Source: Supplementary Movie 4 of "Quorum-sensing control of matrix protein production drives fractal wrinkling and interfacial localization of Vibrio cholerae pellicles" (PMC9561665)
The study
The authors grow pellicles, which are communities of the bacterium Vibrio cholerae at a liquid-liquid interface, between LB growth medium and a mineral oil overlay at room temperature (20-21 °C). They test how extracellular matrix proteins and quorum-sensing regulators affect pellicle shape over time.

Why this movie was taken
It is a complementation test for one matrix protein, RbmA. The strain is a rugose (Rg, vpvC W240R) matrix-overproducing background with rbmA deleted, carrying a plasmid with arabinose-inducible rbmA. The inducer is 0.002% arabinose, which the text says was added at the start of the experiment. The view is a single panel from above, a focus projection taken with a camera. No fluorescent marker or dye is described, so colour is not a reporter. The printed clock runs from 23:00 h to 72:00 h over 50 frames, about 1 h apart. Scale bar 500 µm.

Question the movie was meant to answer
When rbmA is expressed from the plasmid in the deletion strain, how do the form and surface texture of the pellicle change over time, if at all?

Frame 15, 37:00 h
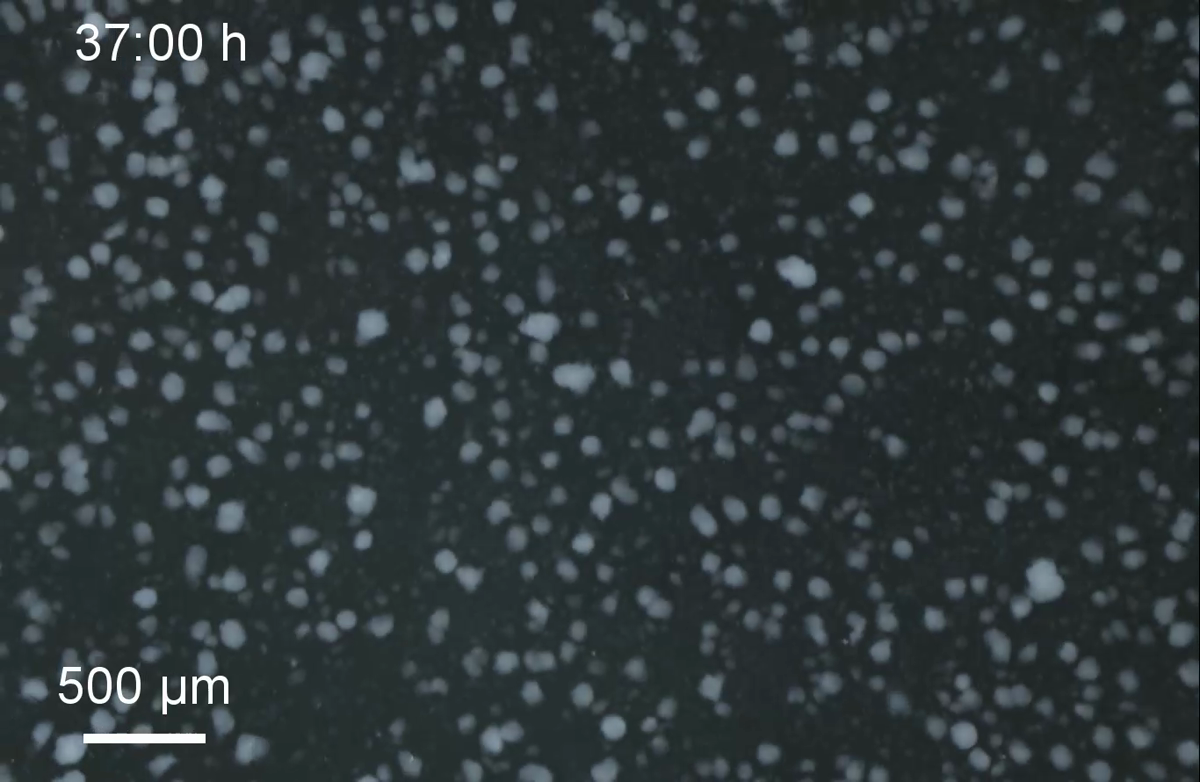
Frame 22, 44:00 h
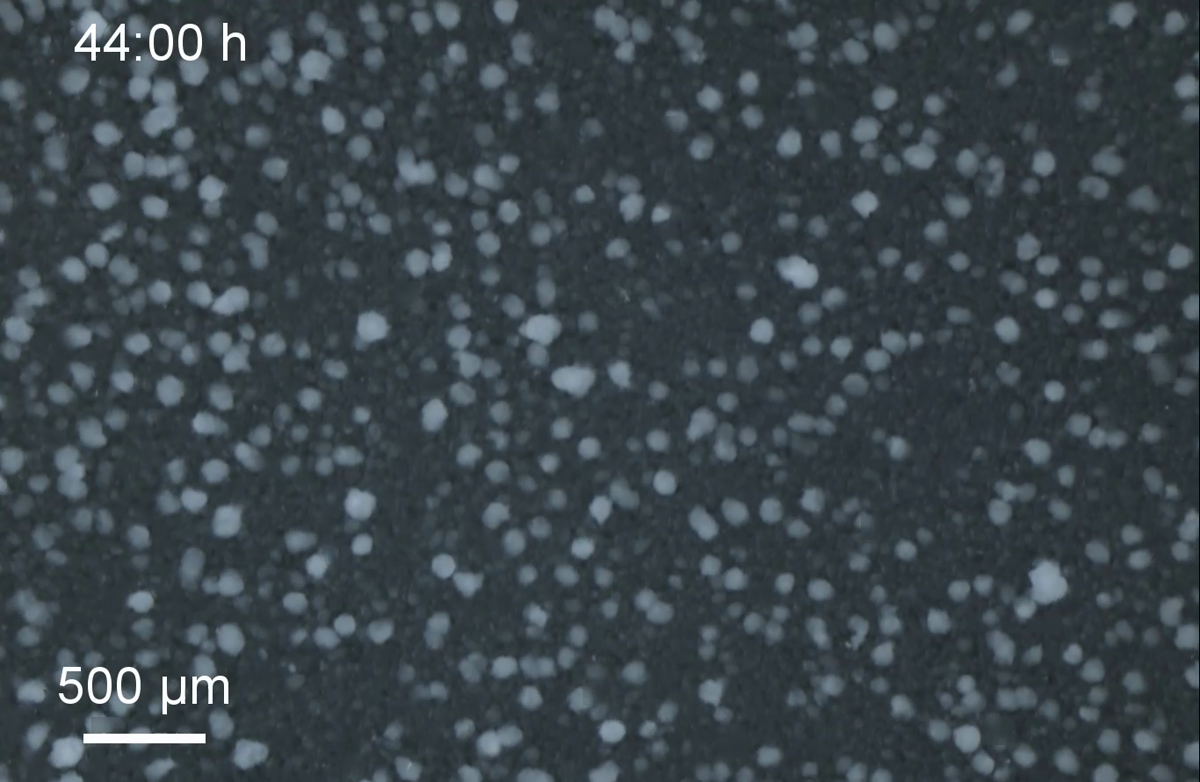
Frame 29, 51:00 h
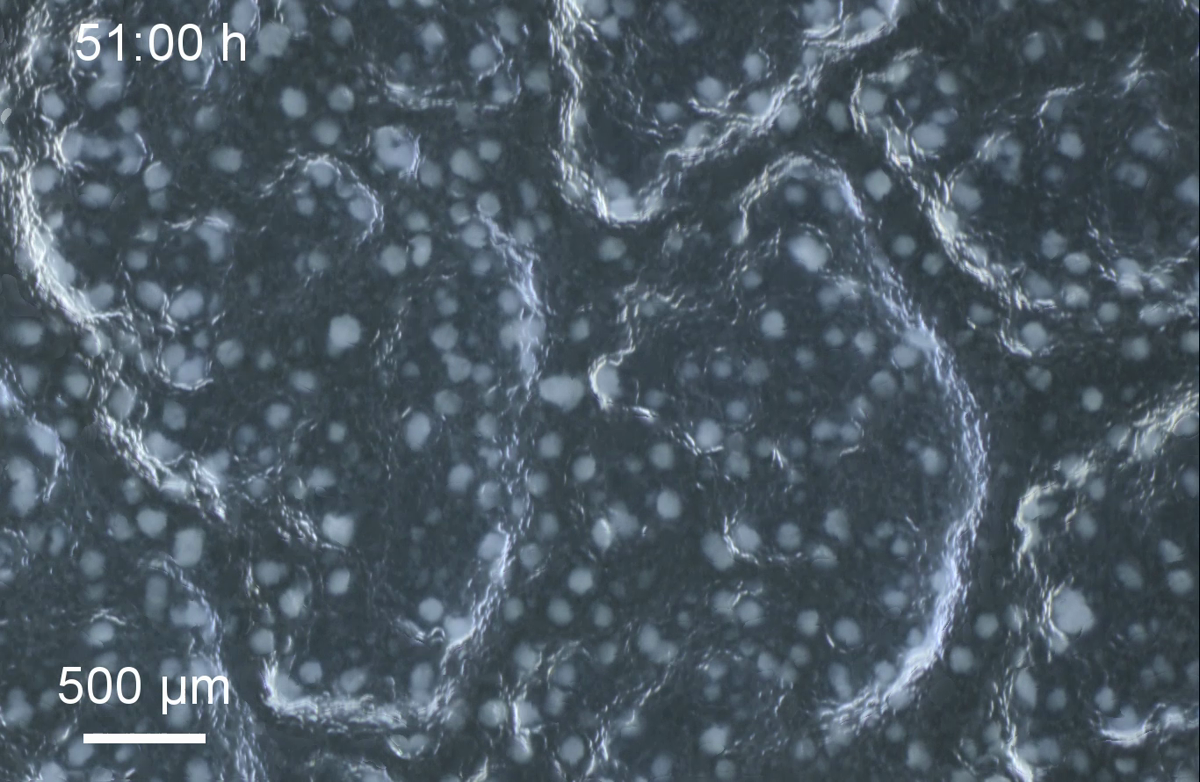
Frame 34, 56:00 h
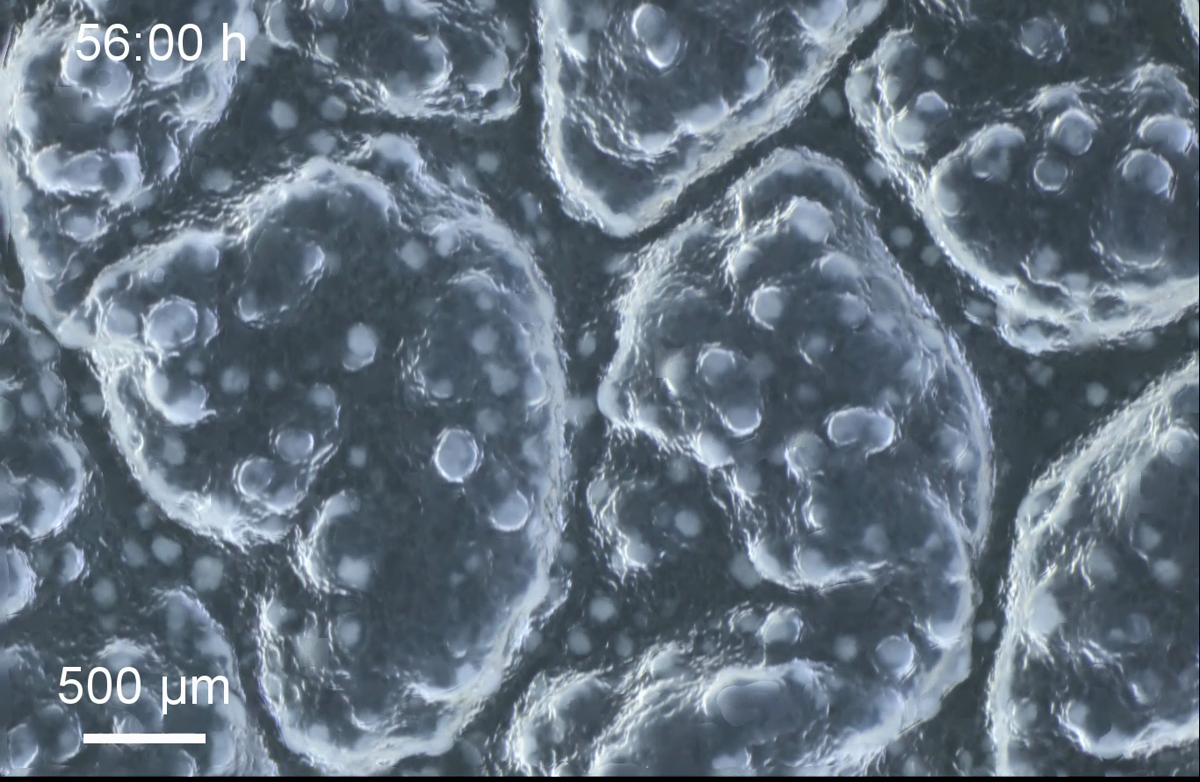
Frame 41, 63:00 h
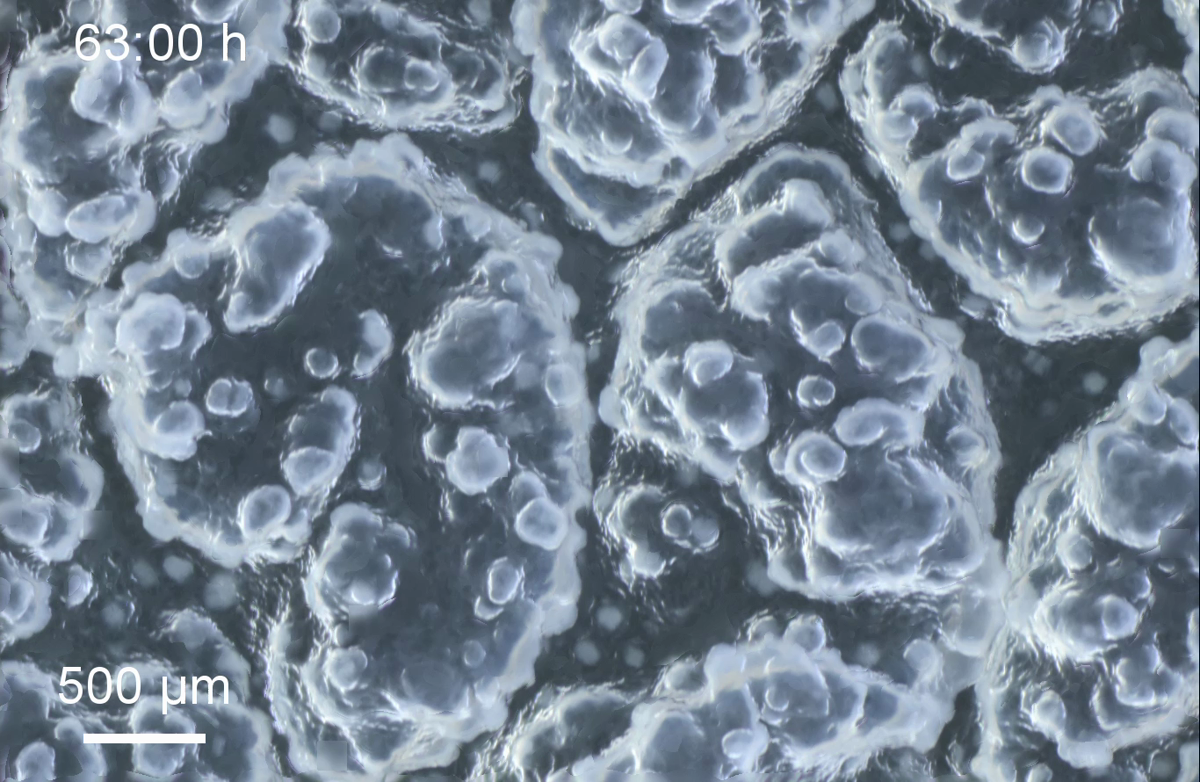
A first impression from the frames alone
Coarse relief may keep the same millimetre scale without RbmA, while the fine tier depends on it. Seen here: the first closed outlines enclose domains about 1.5-2.5 mm across, and fine creases and domes are added at far smaller scales. According to the notes, the deletion strain buckles into smooth undulations 1-2 mm apart, with no fine tier. Inference: the primary wavelength may be set by the film plus interface and liquid, largely independent of RbmA, while RbmA permits a second, short-wavelength tier by keeping clusters distinct or stiffening the film. This would be a more specific role than restoring wrinkling in general.

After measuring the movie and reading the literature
Fine wrinkles need RbmA; coarse equality unsupported
Fine wrinkles need the matrix protein RbmA, as the paper already shows, but the idea that coarse wrinkle spacing is unchanged without it is not supported: in the one deletion movie the first wrinkles are spaced wider than in three other movies and in the published parent strain, though a proper side-by-side control is missing.

The test this idea needs, the Rg parent, deletion, empty vector and complemented strain filmed alike and measured at the same stage, cannot be run: there is one deletion movie, one complemented movie, and no movie of the parent.

A Vibrio cholerae pellicle first buckles into parallel primary wrinkles, then forms curved ridges enclosing domains, then adds fine folds. The first reader proposed that the coarse tier keeps one millimetre scale without RbmA, while the fine tier depends on it.

The movie is described correctly. Between 48 and 51 h a flat film acquires outlines; two nearly complete domains at 56 h measure about 2.0 x 2.6 and 1.6 x 2.3 mm, and fine relief fills them.

The fine tier needs RbmA, and magnification does not explain it. At the deletion movie's pixel size the complemented film still has 64-69% of its relief power below 0.5 mm; the deletion film has medians of 9-25%. This is the source paper's own claim, with titration, empty vector, spectra and late induction.

Equality of coarse scale is not supported. It set primary wrinkles in the deletion strain against later domains in the complemented strain. In the single deletion movie, early lines are 0.92-1.04 mm apart. Three of three movies with intact rbmA, in another genetic background, show 0.52 mm at their clearest onset frames. The published parent value is about 0.6 mm. In the source figure, domains shrink at each of three arabinose steps and stay large in two of two empty-vector panels, one image each and judged by eye. Excess RbmA removes large structure.

Several results count against reading this as RbmA control of the first wavelength. The three rbmA-intact movies share one spacing although rbmA expression in those strains differs widely. The paper's normalised spectra reach one plateau near 2 mm at all doses. My autocorrelation was contaminated by background, with 1.4-1.6 mm at some frames of the comparison movies; local spectra failed; and late spectral peaks do not separate the deletion movie (0.81 mm) from Movie S6 (0.86 mm). Onset time does not separate the strains either.

Seen: fine relief with RbmA, and wider early spacing in one deletion well. Untested: whether RbmA itself, film thickness or stiffness sets that spacing. A stiffer film alone would predict the opposite sign. The two-tier idea is already in the source paper; the invariance claim is unsupported, and a longer first wavelength without RbmA is only a lead.

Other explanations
1. Primary wavelength independent of RbmA (first reader): for, plateau near 2 mm in Fig. 3j, same 0.52 mm across strains with different rbmA levels; against, the deletion movie at about 1.0 mm; about 25% for primary wrinkles, 10% for mature domains. 2. Fine tier missing only because of magnification: against, 0.64-0.69 survives downsampling and Fig. 3 uses one scale; <3%. 3. Different thickness, growth or timing in that one deletion well rather than RbmA: not excluded; first relief about 52 h in S1, but 48-50 h in S5 and 49 h in S4, 31 h in S6 and about 40 h in S7, so timing does not clearly separate them; about 15-20%. 4. S4 follows the low-seeding bypass mode (no primary wrinkles): about 20% for S4; focus projection or hourly frames could also hide a primary stage; Methods give OD 0.01 for all.

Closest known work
Nearest: PMC9561665 (source, opened): same strains, already reports RbmA-independent early stages, RbmA-dependent fine tier, dose response and late rescue. PMC8157956 (opened, passages): Rg parent, primary wavelength ~600 um for OD 0.005-0.1, bypass mode, film model; a search of it for RbmA returned no passages. PMC6453567 (opened, passages): agar biofilms; triple matrix-protein mutant lacks surface features. Left as new: only a tentative longer primary spacing in one deletion movie.

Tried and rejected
Fourier peak in 5 mm windows: dominated by background at 2-3 mm in every movie (S1 medians 1.4-2.9 mm), does not discriminate. Oriented autocorrelation: passes stripe and white-noise controls but accepts real pre-wrinkle frames, so only weak support. Watershed counts oversegment the deletion strain and mis-split S4. Late spectral peaks double-count domain outlines. Movie S2 peels. Fig. 3 domain sizes judged by eye; figure files are not available to scripts.

